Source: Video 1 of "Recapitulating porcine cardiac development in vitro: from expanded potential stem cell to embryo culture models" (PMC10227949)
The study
The authors examine early heart development in pig embryos and treat porcine expanded potential stem cells (pEPSCs) with a stepwise protocol designed to direct them towards cardiac cell types.

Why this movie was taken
The file has no descriptive caption; from the text it is most likely the one video cited for pEPSC cultures put through the 2D cardiomyocyte protocol. Cells were seeded densely in 24-well plates, treated first with BMP4, CHIR99021, Activin A, bFGF and LY294002, then with BMP4, bFGF, insulin, the Wnt inhibitor IWP2 and retinoic acid, then with BMP4, bFGF and insulin, and then kept in maintenance medium with insulin. The frames are a single greyscale transmitted-light view, apparently without fluorescent markers. The scale bar is 500 µm, so the field is about 650 µm wide. No clock is printed; the frame interval, exact day of differentiation and cell line used (T4 or T6) are not stated. No electrical stimulation is mentioned for this video.

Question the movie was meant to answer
Does the cell layer show any movement of its own, and if so, where and with what timing?

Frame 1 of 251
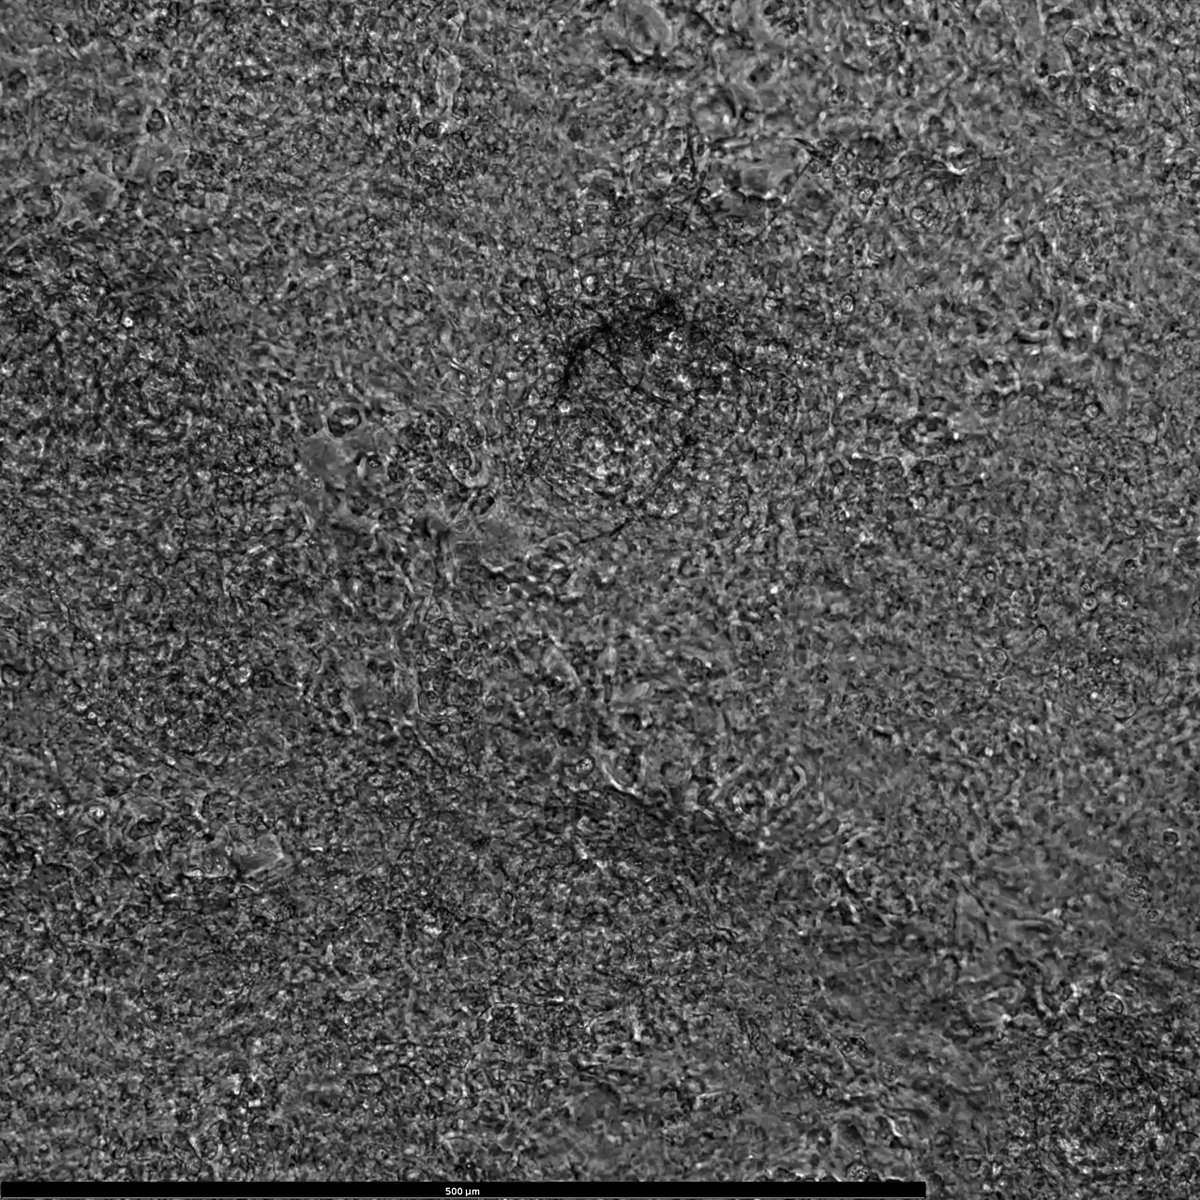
The pig stem cells have grown into a confluent, probably multilayered sheet with almost no bare substrate, so a contraction in one group of cells could pull on its neighbours. Contrast here comes from cell thickness and refraction, so cell identity cannot be read directly. The sheet is uneven: fine-grained, crowded regions adjoin patches with larger, more distinct cell outlines. A dense arc above the centre and an oblique ridge below it are probably thickened or folded tissue.

The protocol first drives cells toward mesoderm with BMP, Activin and Wnt signalling while LY294002 restrains PI3K. IWP2 then blocks Wnt secretion to favour cardiac fate, with retinoic acid, which in other systems biases progenitors toward atrial identity. In other stem-cell cultures, immature cardiomyocytes often depolarise spontaneously. Calcium enters through L-type channels, triggers release from the sarcoplasmic reticulum and binds troponin, letting myosin shorten the sarcomeres; gap junctions pass excitation onward.

The movie tests whether any cells here do this unstimulated. Repeated, local shortening and recoil would suggest beating, whereas slow creep would fit migration, and uniform displacement would suggest stage drift. One frame cannot show whether the sheet is contracting, relaxed or quiescent, so it serves as the positional reference.

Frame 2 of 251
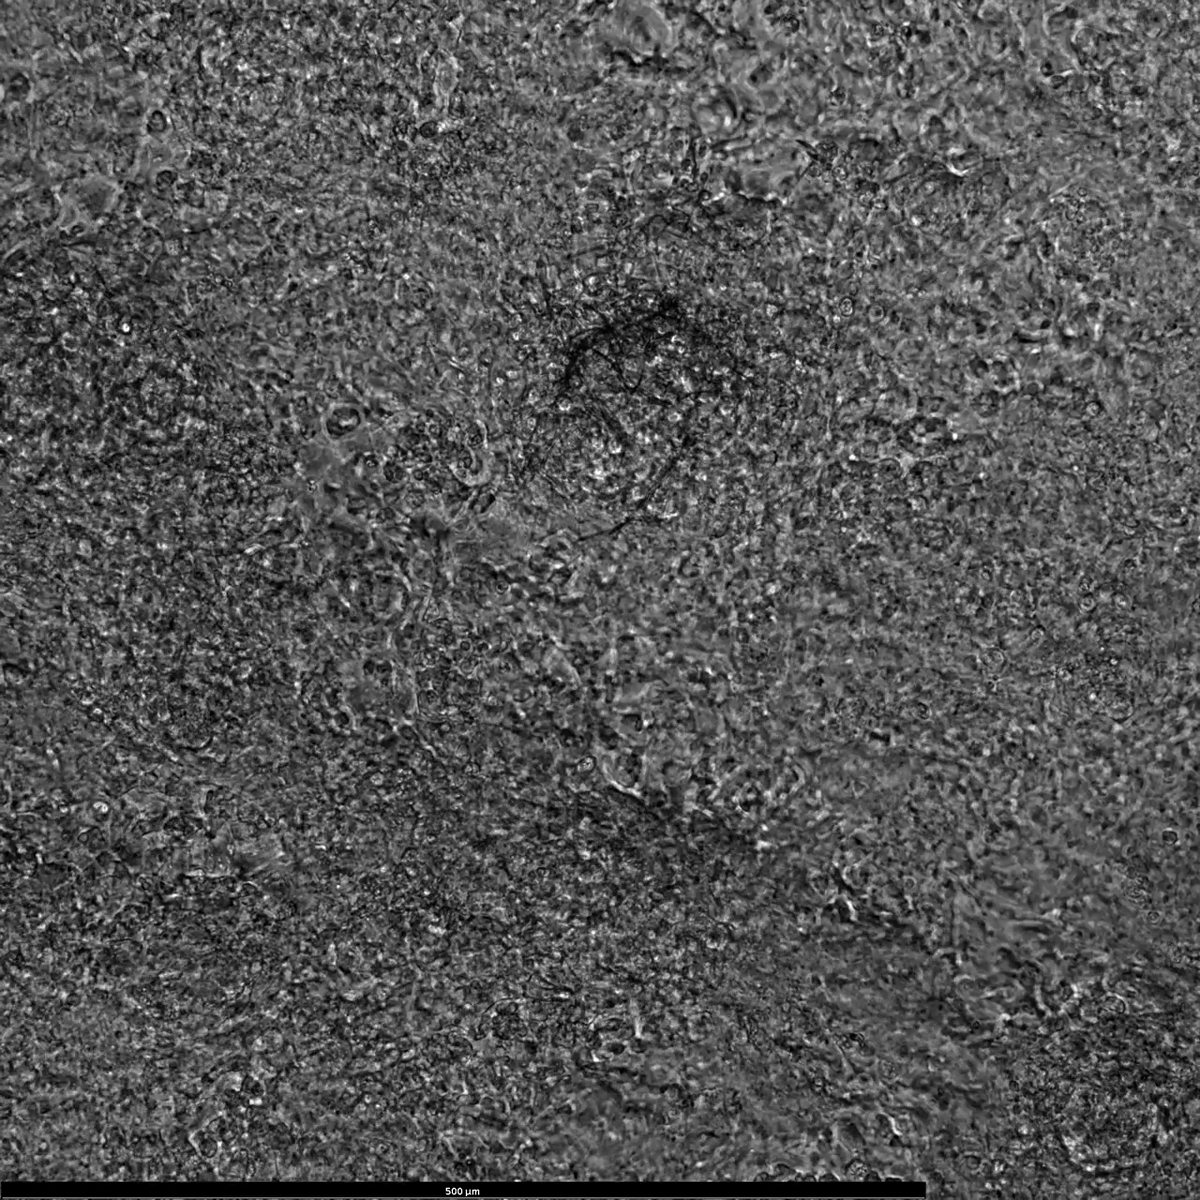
The sheet contracts in this single step, and most of it takes part. About seven-eighths of the field shifts by more than 0.5 µm, typically 1.2 µm and up to about 4 µm, but in opposing directions. Cells draw together in the crowded area beyond the flat cells beside the dense arc, in the area just below the oblique ridge, and on the far side of the arc; the first two lose about 5% of their area. The layer between them is stretched slightly, so the flat cells are pulled about 1 µm. Averaged over the field the movement nearly cancels, which rules out stage drift.

Inward movement toward several centres fits active shortening by groups of cells that drag their neighbours, and it would not arise from refocusing. If these are cardiomyocytes, calcium has probably just reached the myofilaments and myosin is shortening the sarcomeres. Slow remodelling or migration would not cover several micrometres in one step and in several places together, although the frame interval is unknown. One contraction shows neither recoil nor rhythm. A return to the earlier pattern would favour beating, while accumulating change would favour cell movement.

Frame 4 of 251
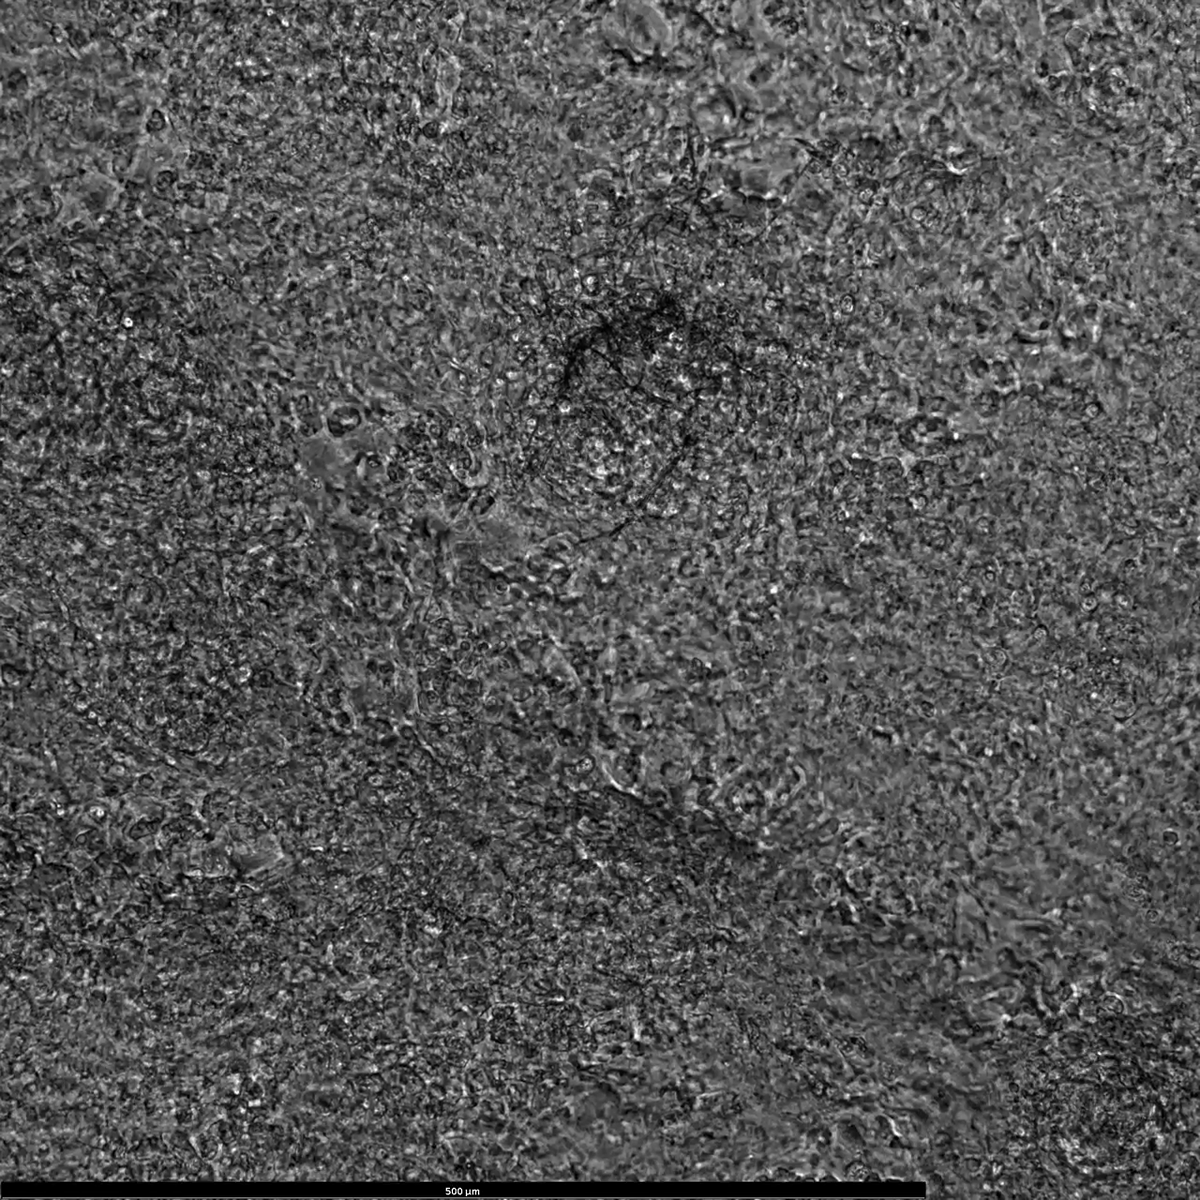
The whole sheet springs back to its earlier shape rather than moving onward. By frame 3 the typical cell is within about 0.3 µm of where it lay in frame 1, and by frame 4 within about 0.1 µm. The crowded cells beyond the flat cells, the cells below the oblique ridge and those beside the dense arc all recover in the same step, and the band along the ridge is sharp again.

A quick reversal followed by a hold argues against migration and fits elastic recoil after a small contraction: the shortened areas widen again and the stretched layer between them slackens. If these are cardiomyocytes, calcium removal from the cytosol would release myosin's grip on actin and let the sheet return. The small remainder in frame 3 could be the tail of relaxation, although video compression could also leave such a trace.

The movement is shared by distant parts of the sheet, so either excitation reached them almost together or one region pulled the rest. One reversal does not establish a rhythm; it must recur in the same places to count as beating.

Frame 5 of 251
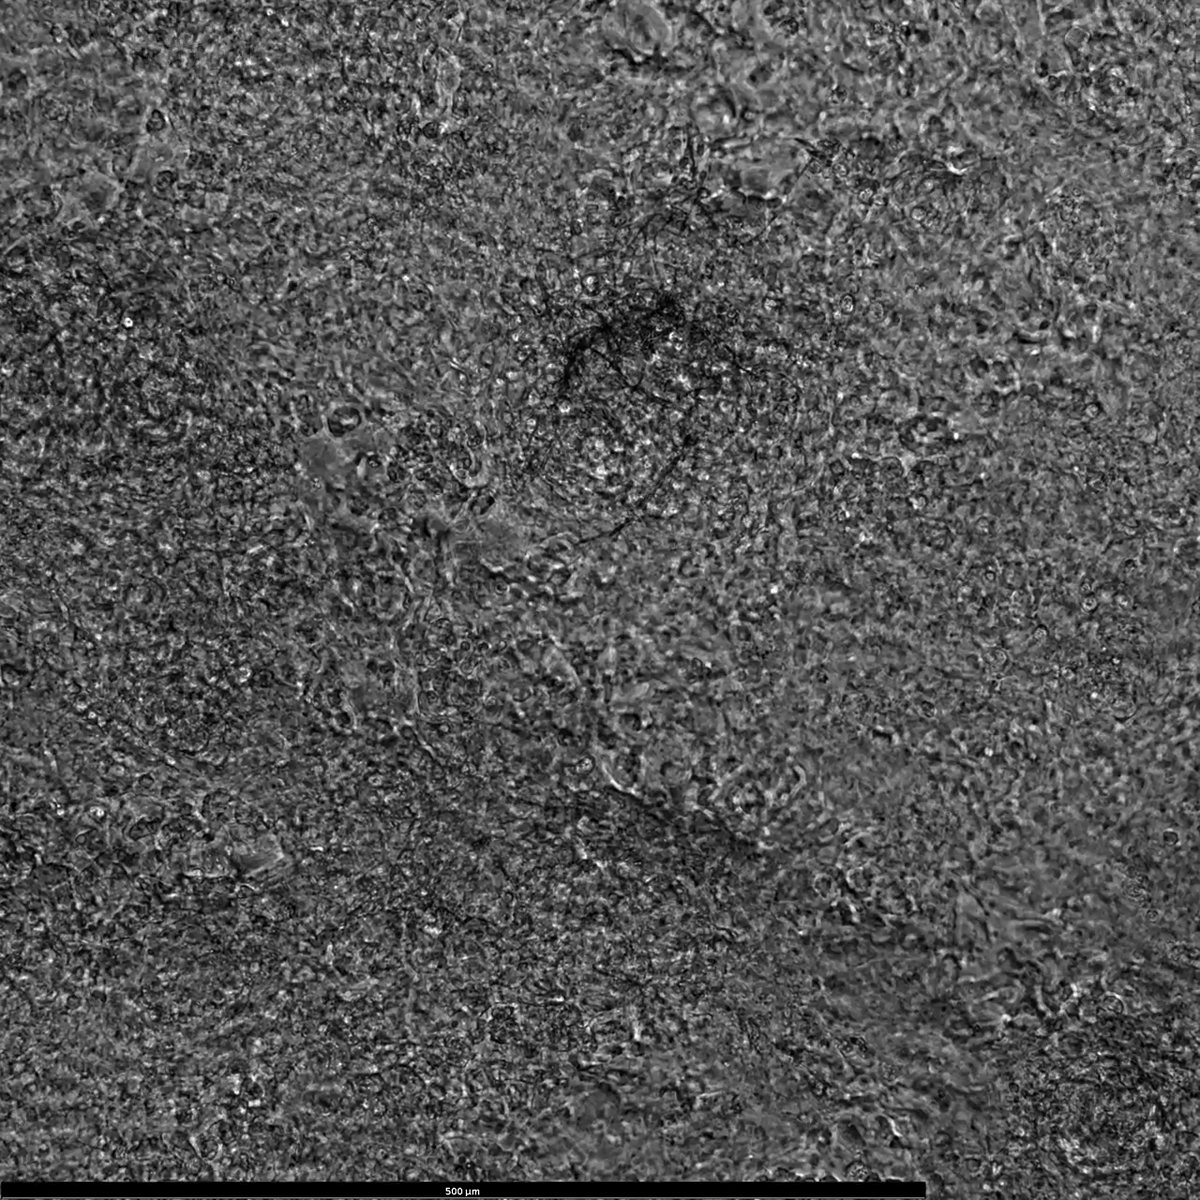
The sheet is mechanically quiet over this step. The crowded cells, the flat cells, the dense arc and the cells below the oblique ridge all move by only about 0.1 µm as they settle, and every region now lies almost exactly where it did before the contraction. No group shortens or pulls on its neighbours.

This stillness extends the hold seen after the recoil and further weakens the case for steady migration, which should keep accumulating displacement. If the shortening cells are cardiomyocytes, they could be in the resting phase between beats: cytosolic calcium would be low, few myosin heads would be bound to actin, and the membrane would be drifting slowly back toward threshold. A layer that contracted only once would look the same. Only a second, similar deformation in the same places would support a rhythm, and the interval between the two would give its period in frames.

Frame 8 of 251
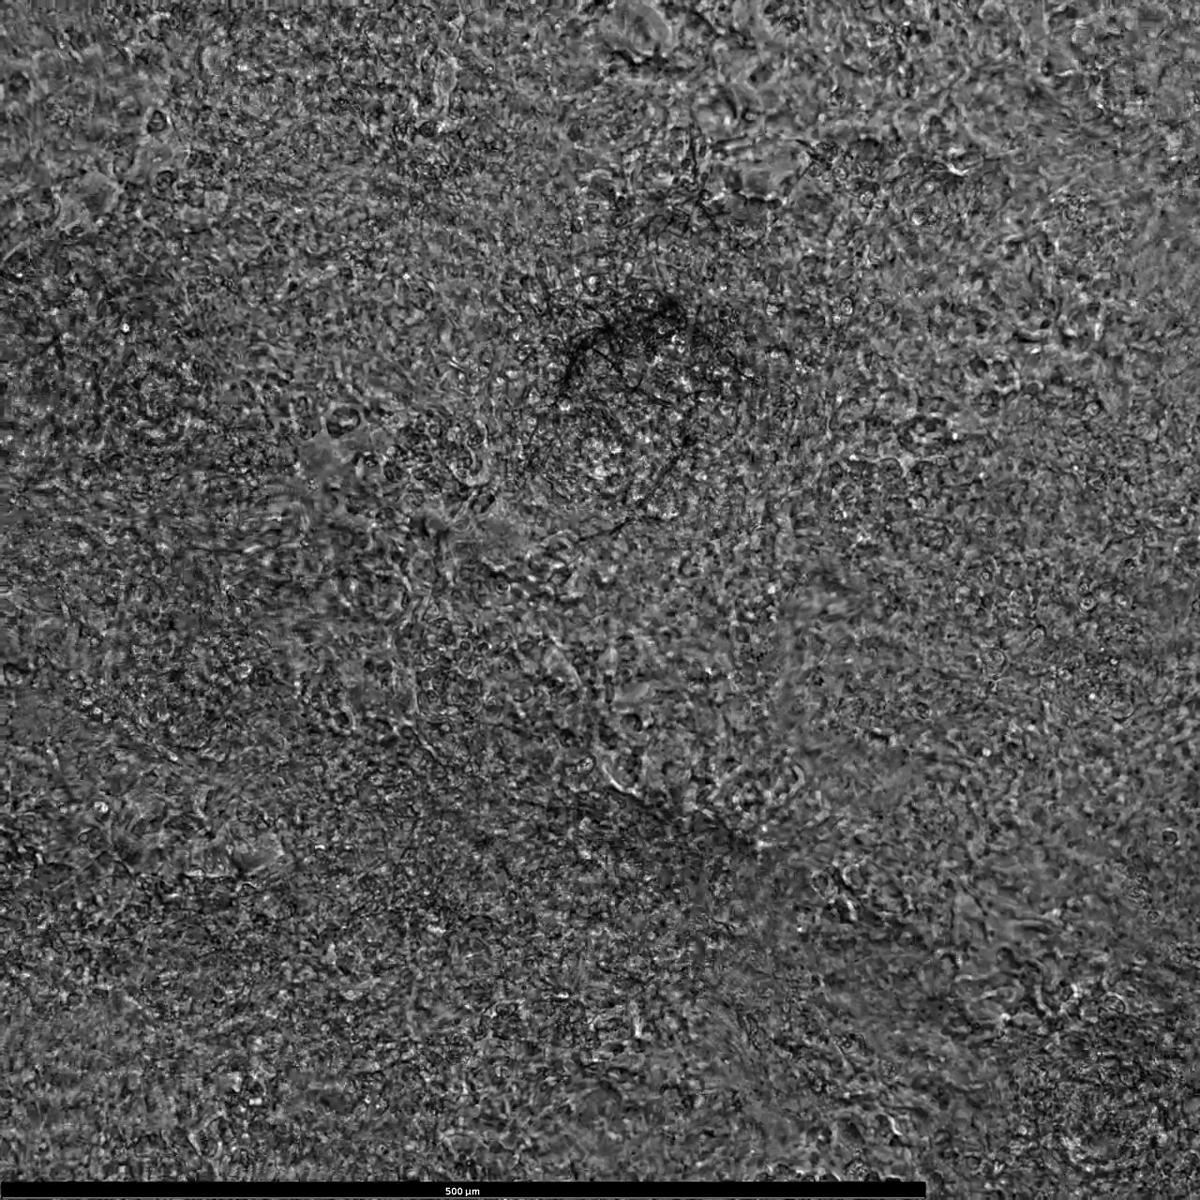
The sheet contracts again after its rest, in almost exactly the pattern of frame 2. Nothing moves through frames 6 and 7; in frame 8 the crowded cells beyond the flat cells, the cells just below the oblique ridge and those on the far side of the dense arc all draw together in a single step. A small refractile body about 5 µm across, riding on the crowded cells, is carried about 3.2 µm, and cells below the ridge move nearly as far. The flat cells are tugged about 0.8–1.5 µm and the arc about 1 µm, in differing directions, so this is not stage drift.

Repetition at the same sites, with the same direction and strength, fits a second twitch much better than crawling. If these are cardiomyocytes, a calcium rise is probably letting myosin shorten sarcomeres at each site, and the body need not be contractile to be carried. The streaked texture between it and the ridge is probably video compression of fast movement.

The two twitches lie six frames apart, a first estimate of the period. Several separate areas shorten, so there is no single visible centre. Recoil must follow before this second movement counts as a full beat.

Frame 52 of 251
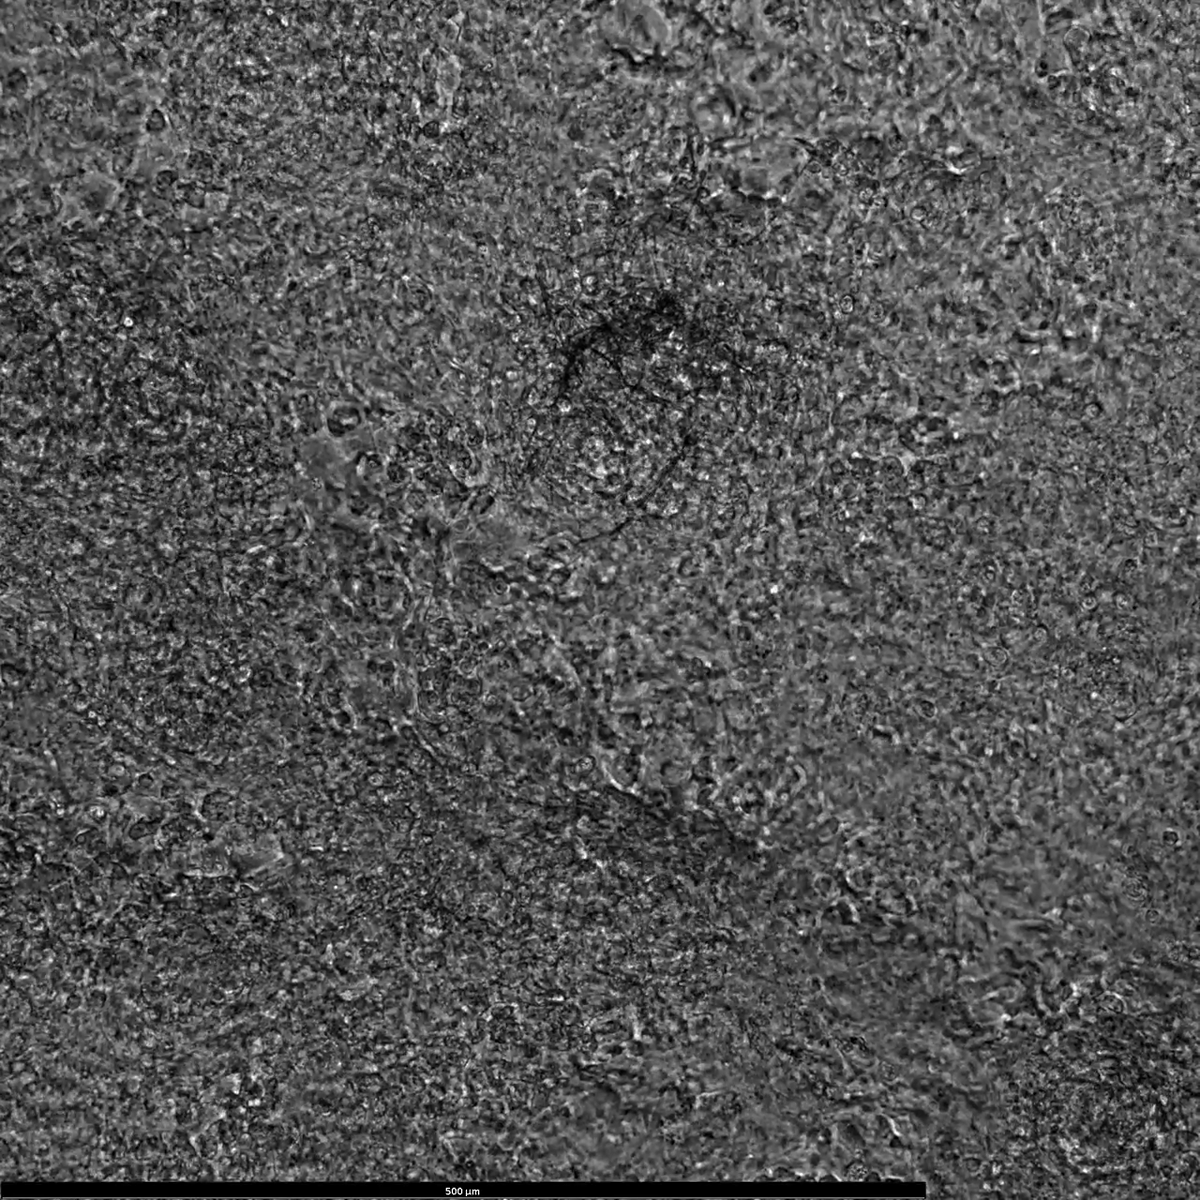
The sheet beats spontaneously and regularly. Since frame 8 it has twitched and recoiled seven more times, in frames 14, 19–20, 25, 31, 37, 42–43 and 48, each time with the same centres of shortening, or once every 5.8 frames. The refractile body shows one cycle clearly: at rest in frames 46 and 47, carried about 2.9 µm in frame 48, three-quarters of the way back in frame 49, and settled from frame 50 to 52. Crowded cells, ridge cells and arc move and recover together.

The twitches in frames 19–20 and 42–43 look weaker only because each fell between two frames, so neither caught the peak. A twitch takes about one to one and a half frames and rest takes most of the cycle. By frame 52 the sheet is back in shape, with only about 0.2 µm of uniform shift since the start, so contraction leaves little lasting rearrangement, unlike migration.

If these are cardiomyocytes, SERCA and sodium–calcium exchange probably clear calcium from the cytosol within that short time, freeing myosin so the stretched neighbours spring back. Cardiac identity is still inferred, since nothing is labelled.

